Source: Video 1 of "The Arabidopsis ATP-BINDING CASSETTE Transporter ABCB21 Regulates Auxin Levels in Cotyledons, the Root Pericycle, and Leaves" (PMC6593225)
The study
The authors compare wild-type Arabidopsis thaliana (Col-0) with abcb21 mutants, measuring auxin transport, auxin levels and growth in roots, seedling shoots and leaves, to find what ABCB21 does in the plant.

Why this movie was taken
It is part of the phototropism tests. Seedlings were given about 36 h of light, then kept in the dark so that the hypocotyls (seedling stems below the cotyledons) lengthened to 7-8 mm. At 3 days they were moved to silicon dioxide and water, left for 30 min, then lit from one side with blue LED light (0.4-0.8 µmol m-2 s-1). Greyscale side view, no fluorescent marker. Eight seedlings stand in one row: seedlings 1-4 are abcb21-2, 5-8 are Col-0 (numbering presumably left to right). The movie covers 3 h. The methods give one image per 10 min, but the file seems to hold more distinct frames, so the interval is unsure. No clock or scale bar; the side of the light is not stated.

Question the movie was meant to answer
How do light-treated seedlings of the two genotypes respond to one-sided blue light over 3 h, and do they differ?

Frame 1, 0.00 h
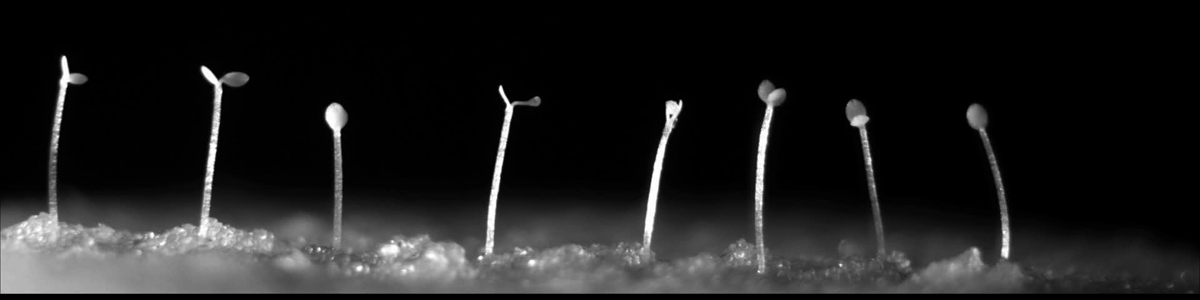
Each seedling is a phototropic organ: the cotyledons and shoot apex supply auxin, and the hypocotyl below carries it toward the root and elongates in response. In work on Arabidopsis, the blue-light receptors phot1 and phot2 sense the light gradient across the hypocotyl, with phot1 responsible at dim fluence rates like this one (PMC4786545). They signal through NPH3 and alter auxin transport by PIN and ABCB proteins, so auxin builds up on the shaded side, where cells expand faster and bend the stem toward the light. ABCB21 can move auxin into or out of cells, so the experiment asks whether losing it changes the supply or distribution behind that bend.

For now gravitropism keeps the hypocotyls roughly upright, with no common direction of curvature. Seedling 3 is straight, 1, 2, 4, 5 and 6 tilt toward the seedling 8 end, by about 20° in the upper stem of 5, and 7 and 8 lean the opposite way, by about 10° and 20°. Each therefore needs its own baseline. The apical hooks have opened and several cotyledon pairs are spread, as expected after the earlier light treatment. Bending will therefore not be confounded much by hook opening. No genotype difference in phototropism can be read yet.

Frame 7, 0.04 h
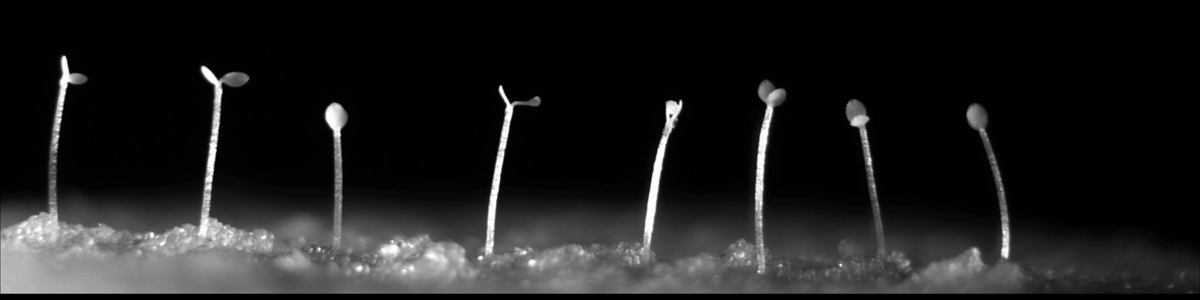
Both genotypes are at the start of the lag before phototropic bending, and this frame cannot add to the baseline, because it repeats the opening exposure. The unchanged tilt of all eight hypocotyls and cotyledon pairs therefore says nothing about how still the plants are.

In other work on Arabidopsis, blue light activates phot1 and NPH3 is rapidly dephosphorylated (PMC4786545), but a visible bend also needs lateral auxin redistribution and then unequal cell expansion. Light perception has probably begun if the blue light is already on, though nothing here shows it directly. Nothing can yet be said about elongation, about how firmly the seedlings stand, or about ABCB21.

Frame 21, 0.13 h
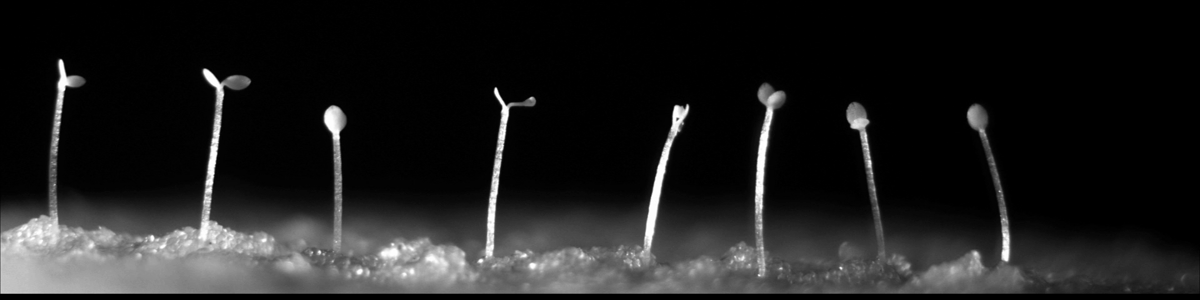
The hypocotyls are still in the lag before phototropic bending, but several are swaying. Seedling 5 leans further toward seedling 6 by about 3°, its displacement growing steadily from base to cotyledons, so it swings almost as a straight rod without a new bend in the upper hypocotyl. Seedling 4 swings nearly as far the opposite way, by about 2-3° toward upright and also from its base. Seedling 1 moves about 1° with 4, 2 less than 1° with 5, and the rest barely change.

A shared light gradient should drive the seedlings toward one side, so these opposed movements are probably not phototropism. Nutation, the slow swaying of growing stems, could cause them through small, shifting differences in expansion. Relaxation after the transfer and handling is as likely; the stem bases keep their place among the neighbouring grains, so no seedling visibly sinks into the substrate. Seedlings 4 and 5, presumably one of each genotype, need new baseline angles, and the early lean of 5 should not count as a wild-type response.

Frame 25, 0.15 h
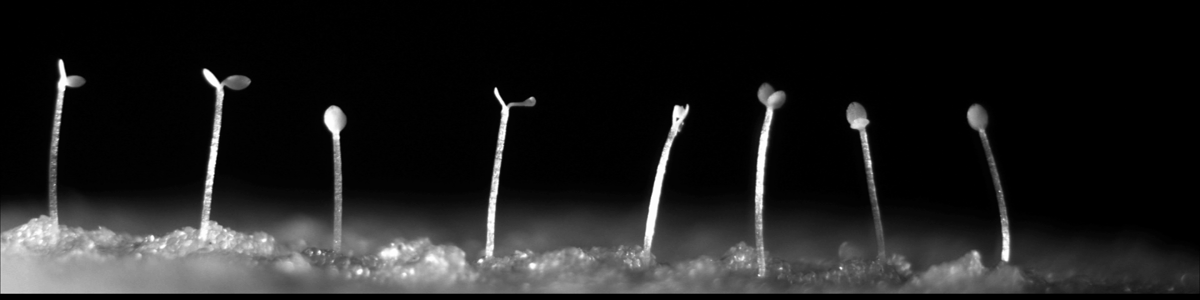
All eight seedlings remain in the lag before phototropic bending as far as can be told, since this frame repeats the previous exposure. That seedling 5 keeps the lean it has just acquired is therefore no evidence that it has paused or come to rest.

Underneath, phot1 signalling and the first shifts in auxin transport are probably under way if the blue light is on, but nothing here reports them. The identical stillness of presumed abcb21-2 and Col-0 seedlings gives no information on ABCB21.

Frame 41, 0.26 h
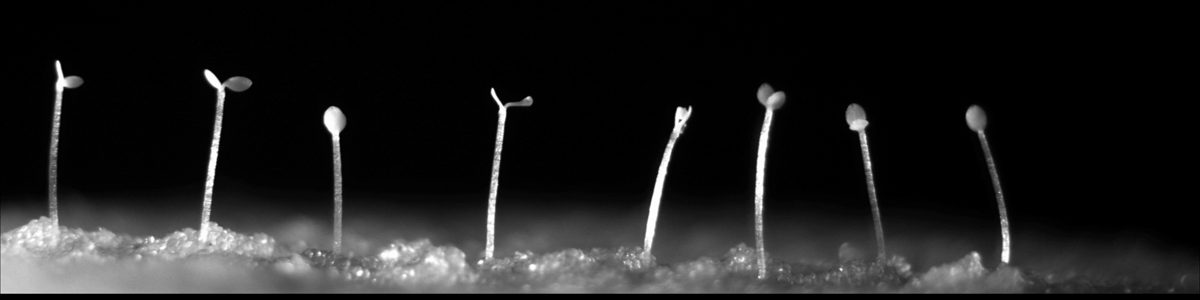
Seedlings 4 and 5 keep swaying in opposite directions, more slowly than at first, while the hypocotyls otherwise stay in the lag before phototropic bending. Seedling 5 (presumably Col-0) turns a further 1-1.5° toward seedling 6, and 4 (presumably abcb21-2) turns at least as far toward upright. Displacement in both rises from almost nothing at the base to its greatest below the cotyledons; 5 adds no clear upper bend, though in 4 the tip turns slightly more than the stem beneath. Seedlings 1 and, faintly, 7 and 8 move with 4, while 2 moves with 5. Seedlings 3 and 6 stay put, so this is not a shift of the whole field.

A sway that fades and has no common direction fits relaxation after handling or nutation better than a light response. The stem bases do not shift against the grains around them, so sinking into the substrate is not seen.

With no shared direction at about 16 minutes, neither genotype shows phototropism yet. Auxin redistribution may already be under way, but the unequal growth it should cause is not visible.

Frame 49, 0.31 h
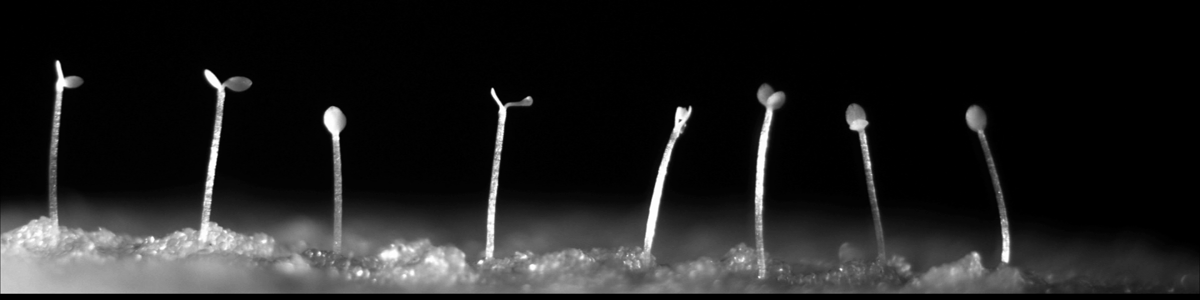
All eight hypocotyls are still in the lag before visible phototropic bending at the last real view, and this frame only repeats it. Seedling 5 has therefore not been shown to stop, and its movement should not be read as stepwise or episodic.

At about 19 minutes, absence of bending is not evidence of a weak response, because auxin must first be redistributed across the stem and then drive unequal expansion. Auxin may already be shifting, but no difference in expansion between the flanks can be seen, so ABCB21's contribution is still untested.

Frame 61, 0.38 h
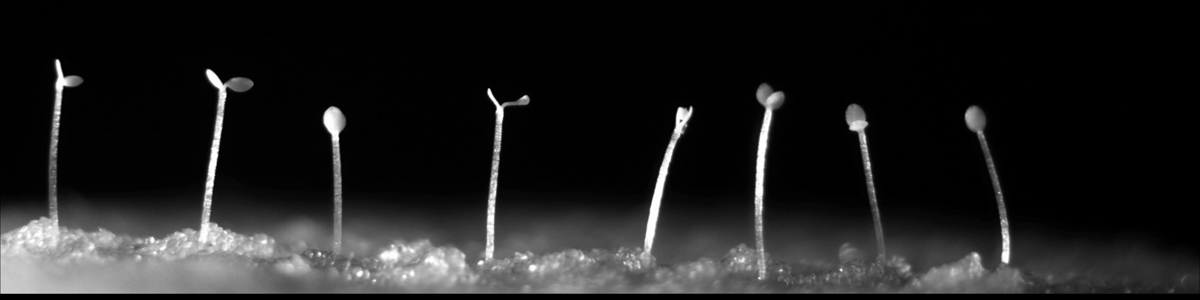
Seedling 4, presumably abcb21-2, goes on straightening, now a little more in its upper than its lower hypocotyl. The lower stem moves barely 1°, while the upper stem turns about 2-3° toward seedling 3 and carries both cotyledons along, so this is not just one blade opening. The upper flank facing seedling 5 is probably elongating slightly faster. Seedling 2, also presumably abcb21-2, moves the other way by about 1°, mostly in its upper half, and 5 drifts a last fraction of a degree as a rod. Seedlings 6 and 8 edge toward seedling 1 at the limit of detection; 1, 3 and 7 hold.

At about 23 minutes, either upper-stem movement could be the onset of phototropism, but the two presumed mutants turn in opposite directions, so they cannot both be following the light. In seedling 4 the motion continues its earlier drift and brings a leaning stem closer to vertical, which gravitropic straightening or nutation would also do; in 2 it goes against gravity. A shared direction across seedlings is still needed, and nothing here separates the genotypes.

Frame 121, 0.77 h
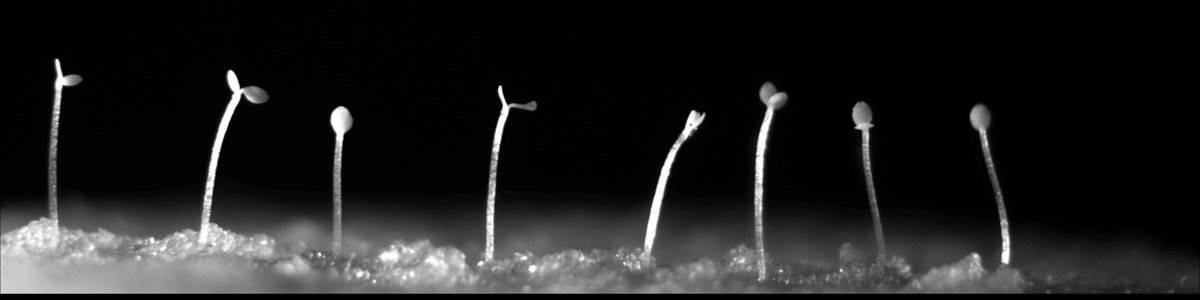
Phototropic bending has begun in most seedlings, and with a shared direction. The upper hypocotyls of 2, 3, 4, 5, 7 and 8 turn toward the seedling 8 end, 6 turns by only about 5°, and 1 does not yet bend. Bases stay put while upper stems curve, by about 20° in 2, 13-17° in 4 and 5, and 8-10° in 3, 7 and 8. Cells on the flank facing seedling 1 are therefore probably elongating faster, as expected from auxin build-up on the shaded side. Light probably comes from the seedling 8 end. Straightening by gravity could help 7 and 8, but 2, 4 and 5 bend further from vertical, against it.

Seedling 2 leads: its upper stem has begun to turn by 0.51 h and has gained more than 10° by 0.64 h, when 3, 4, 5 and 7 are just starting; 6 and 8 follow by 0.77 h. Seedling 4's earlier swing has reversed, so it was probably nutation or gravitropism.

Responders include both presumed genotypes, and the strongest and weakest are both presumed abcb21-2, so losing ABCB21 evidently does not block bending; no consistent difference is visible yet.

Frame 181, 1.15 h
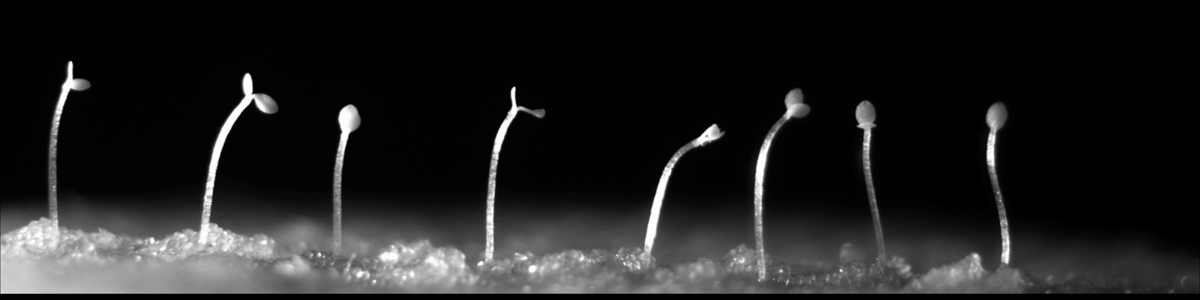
Phototropic bending is now sustained, and it continues in the same shared direction. Seedling 6 advances most, its upper hypocotyl going from a slight tilt to roughly 40-45° from vertical, while the apex of 5 swings to about 60°. These stems curve across their upper half above a lower part that holds its angle, so the cells still able to elongate are probably responding while mature basal cells are not. Seedling 8 shows this best and turns almost as fast, by about 22°: its base keeps its old lean while its upper stem passes vertical by about 10°, forming an S that gravitropic straightening alone should not produce.

Seedling 1, previously the weakest, starts to bend at about 0.9 h and gains about 15°, so it was just late. Seedlings 2 and 4 gain about 14° and 3 about 8°; 7, although it had begun to turn earlier, now gains only about 5° and is the weakest.

Presumed Col-0 seedlings 5, 6 and 8 turn faster than any presumed abcb21-2, but 7 hardly turns, so a mutant deficit is only a hint.

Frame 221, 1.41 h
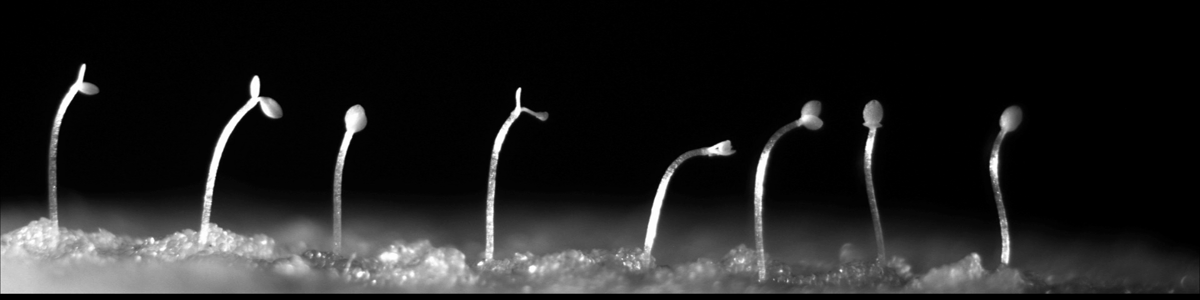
Phototropic bending continues in all eight seedlings, and the uneven growth of the two flanks is now turning the presumed Col-0 stems fastest. The upper hypocotyl of 6 swings from about 40-45° to 65° from vertical and that of 5 to about 85°, close to horizontal, while 8 gains roughly 18°. Their lower stems hold position, so curvature still builds in the upper elongation zone. Seedling 7 speeds up slightly and gains about 8°; its upper stem now leans about 10-13° beyond vertical above a base that still leans away. Because the base and tip point to opposite sides, gravitropic straightening alone would not explain it: 7 is slow rather than unresponsive.

Among presumed abcb21-2 seedlings, 1 advances most, by about 14°, and 2, 3 and 4 by about 6-8°. This strengthens the hint that bending is slower without ABCB21, perhaps through altered auxin supply or lateral distribution. But 7 turns no faster than these mutants, and genotype is confounded with position: if light comes from the seedling 8 end, presumed Col-0 plants stand nearer the lamp and could shade those behind. Starting postures also differ, and auxin itself is not visible here.

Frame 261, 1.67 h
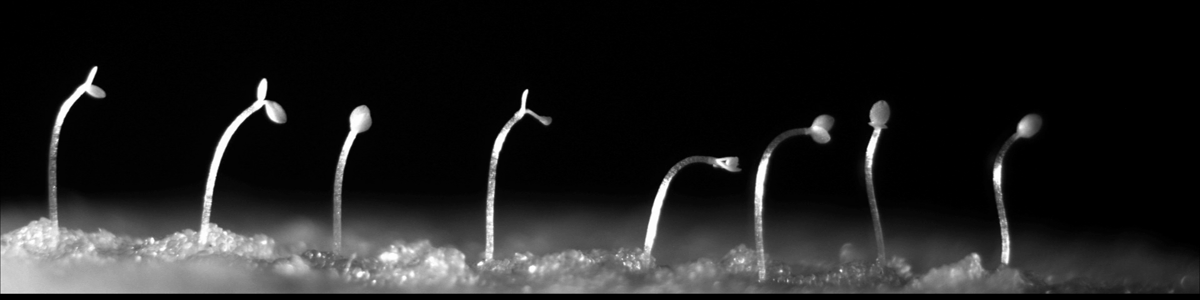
Phototropic growth is now outrunning gravitropism in the strongest presumed Col-0 stems. The apex of 6 turns from about 65° to nearly horizontal, and that of 5 from about 85° to 10-13° below horizontal. If the light comes in roughly level from the seedling 8 end, 5 has slightly overshot its direction. An aligned tip should lose most of its light gradient, so continued turning probably reflects auxin asymmetry and uneven growth already set up in cells below; a drooping apex or lower light source could contribute.

Seedling 8 turns as fast as 6, its upper stem now leaning nearly 50° over a base that stays put, and slightly faster than before. Seedling 7 continues at its slow, steady pace to about 20° beyond vertical, against gravity, so its response is phototropic too.

Among presumed abcb21-2 seedlings, 1 gains about 11°, more than 7, and 2-4 gain about 4-8°, much like 7. The slower average without ABCB21 thus persists, with overlap between genotypes and position still confounded.

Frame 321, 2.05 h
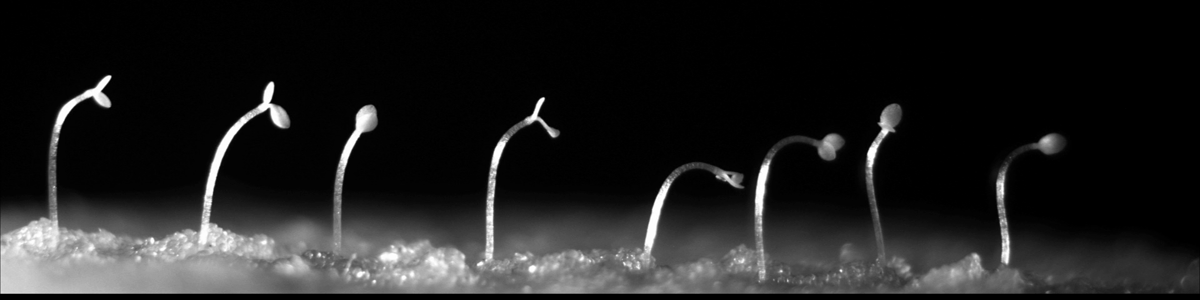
Phototropic bending has carried the two leading presumed Col-0 stems past horizontal: the apex of 5 now points roughly 25-30° downward and that of 6 about 15°. In 6 the crown of the arch sinks along with the cotyledons while the lower stem holds, so curvature is being added below the apex, probably as uneven growth continues or spreads toward the base. Overshoot from existing auxin asymmetry fits, but two drooping tips also make a lower light source or sagging under cotyledon weight plausible. Gravitropic counter-bending does not yet win.

Seedling 8 now turns fastest, its upper stem swinging from nearly 50° to about 80°, and 7 doubles its pace, gaining about 15° to lean roughly 35° beyond vertical.

Among presumed abcb21-2 seedlings, 1 and 4 gain about 13-17° and 2 and 3 about 6-8°. Without ABCB21 the bend still progresses, with 1 and 4 keeping pace with 7, so the slower average remains confounded with position.

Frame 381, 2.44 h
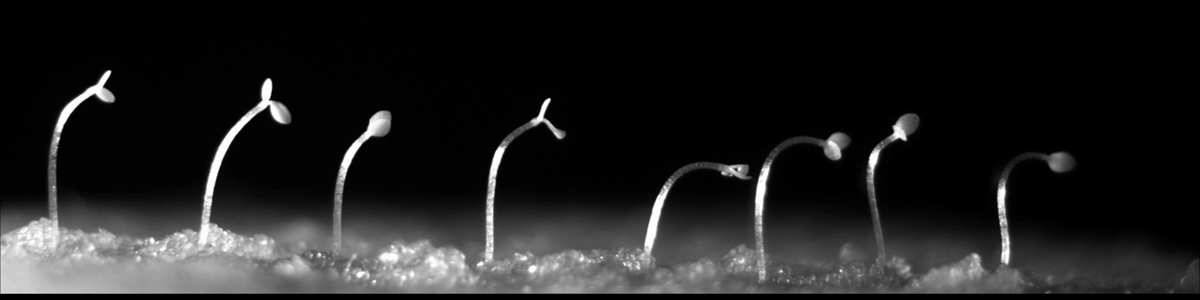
Phototropic bending is no longer advancing in every seedling: in four of them, growth that straightens the upper stem has begun to win, and it does so at nearly the same time in both presumed genotypes. In 5 (presumably Col-0), the apex droops up to about 2.2 h, then lifts to some 10-20° below horizontal, which weakens sagging or a lower lamp as explanations. Seedling 6 peaks and begins to lift by a few degrees. Presumed abcb21-2 seedlings 1 and 2 peak at only about 60° from vertical and then swing back by some 7-8°. Below these tips the stems still curve toward the seedling 8 end, so the bend is spreading toward the base while the apex straightens.

Gravitropism and autostraightening, the organ's own resistance to curvature known from Arabidopsis inflorescence stems (PMC10352312), could both favour expansion on the lower flank. Because 1 and 2 reverse far short of the presumed light direction, loss of the light gradient at an aligned tip cannot be the whole cause.

Others still bend. Seedling 8 passes from about 80° to 10° below horizontal, 7 gains about 20°, 3 about 15°, and 4 curves mainly lower down. The smaller peak angles in 1 and 2 fit a weaker phototropic drive in the mutant or, equally, shading farther from the presumed lamp.

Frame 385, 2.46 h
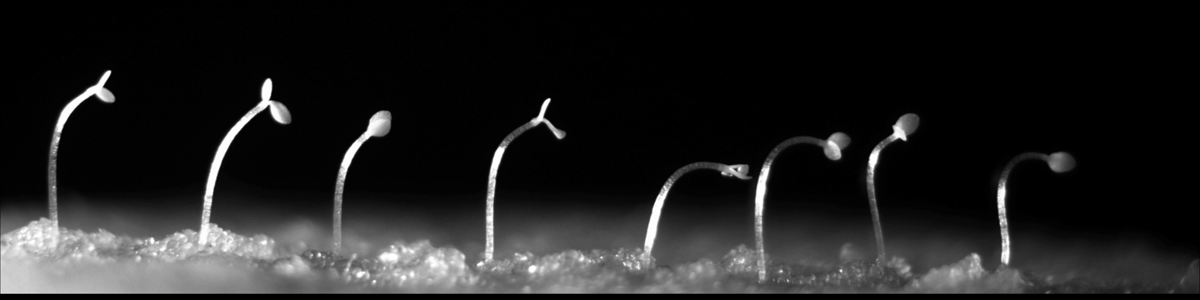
None of the eight hypocotyls changes posture here, because the frame repeats the preceding exposure. It should not be read as unequal growth stopping, or as phototropism and gravitropism having reached balance in any stem.

The contrast between genotypes is therefore unchanged: the presumed Col-0 stems 5, 6 and 8 lie somewhat past horizontal, while 7 and all four presumed abcb21-2 stems remain short of it, at roughly 50-60° from vertical. Seedlings 5, 6, 1 and 2 were lifting and 3, 7 and 8 still bending at this view.

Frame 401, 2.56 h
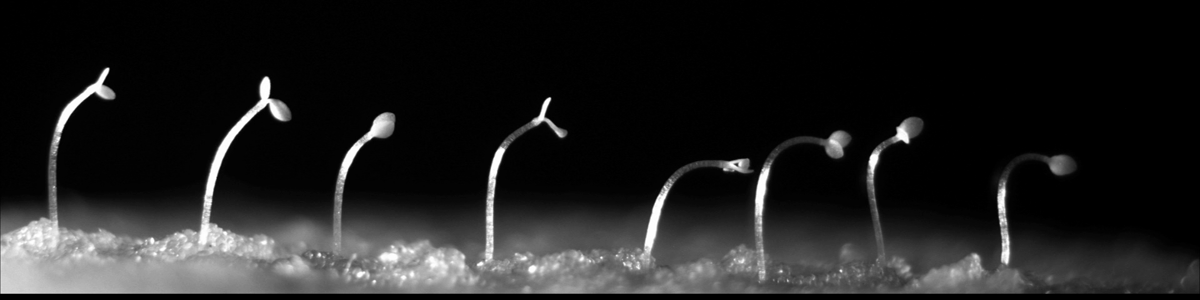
Growth is now clearly divergent: some hypocotyls still bend phototropically while others straighten. Seedling 5 (presumably Col-0) lifts its apex by another 7-9°, to within 10° of horizontal, and 6 by about 3°, so recovery from overshoot is real. The lower flank of these upper stems is probably now expanding slightly faster, through gravitropism and autostraightening.

Seedlings 3 and 7 still turn toward the presumed light by about 5-7°, with most displacement near the cotyledons, and 8 dips about 3° further; 4 barely changes at its tip. Seedlings 1 and 2, presumed abcb21-2, swing back by about 4° each although they are still far from horizontal, which suggests that a weaker phototropic drive is exceeded by gravity or autostraightening.

With 3 bending and 1 and 2 reversing, the mutants do not act uniformly.

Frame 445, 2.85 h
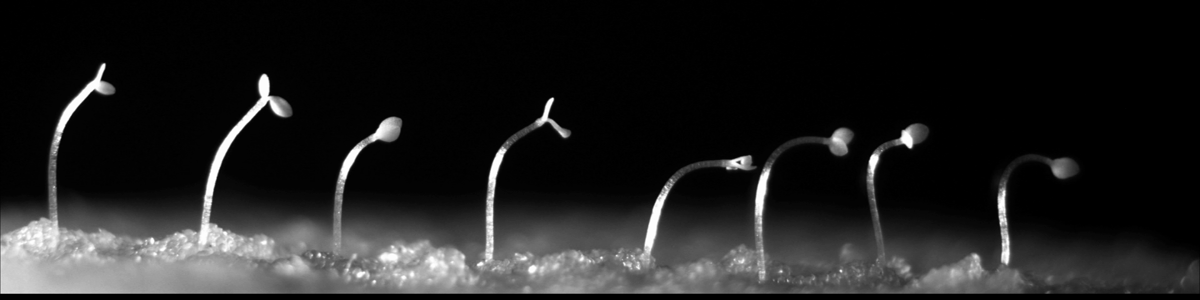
Growth in the hypocotyls is now sorting them by stage of response rather than by genotype alone. In 5 and 6 (presumably Col-0), faster expansion of the lower flank probably continues, lifting each apex by about another 5°, so that 5 lies about horizontal and 6 a few degrees below. Seedlings 1 and 2, presumed abcb21-2, straighten at least as much: 1 swings back about 8° and 2 about 5°, both to roughly 43° from vertical.

The slower seedlings 3 and 7, one of each presumed genotype, still bend toward the presumed light by 8-9°, their cotyledons moving outward and down over nearly fixed lower stems. Seedling 8 sinks slightly further, so it remains in overshoot. The tip of 4 holds its angle while its middle stem curves further outward, so the bend is moving toward the base there.

Reversal in 1 and 2 without alignment fits a weaker phototropic drive, from altered auxin distribution or from dimmer, shaded light, overcome by gravitropism or autostraightening. But with 3 still bending, loss of ABCB21 does not itself fix an early plateau.

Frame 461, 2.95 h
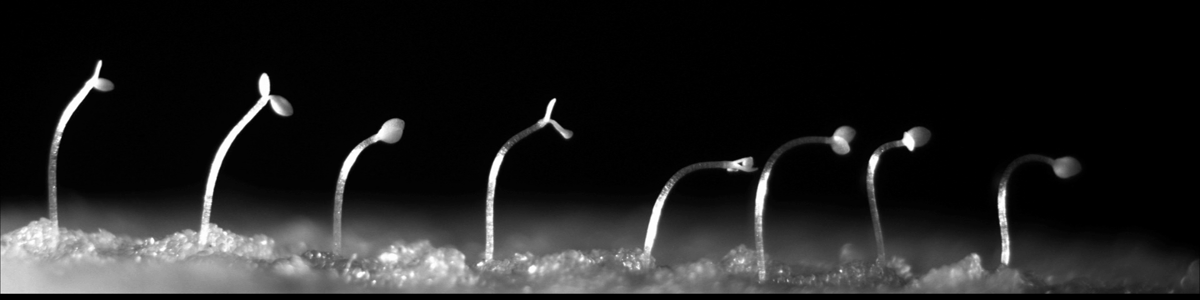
Growth toward the presumed light is now most active in the late responders. Seedling 7, presumably Col-0, turns its upper stem down by roughly another 5°, to about 75-80° from vertical, over a fixed lower stem. Cells on its upper, shaded flank therefore probably still expand faster. Seedling 3, presumably abcb21-2, makes a smaller move outward and down, and 4 and 8 edge outward near the detection limit.

Seedling 6 lifts very slightly, continuing its recovery from overshoot, whereas 5 stops rising and may dip a little, so its tip is probably settling or oscillating about horizontal. Seedling 1 rises and swings back again, which supports growth reversal by gravitropism or autostraightening well short of alignment; 2 barely changes.

By nearly 3 h all presumed Col-0 stems are close to horizontal, while the presumed mutants remain clearly steeper. This is consistent with slower or weaker bending without ABCB21, but four plants per genotype, different starting postures and grouped positions still leave shading possible.

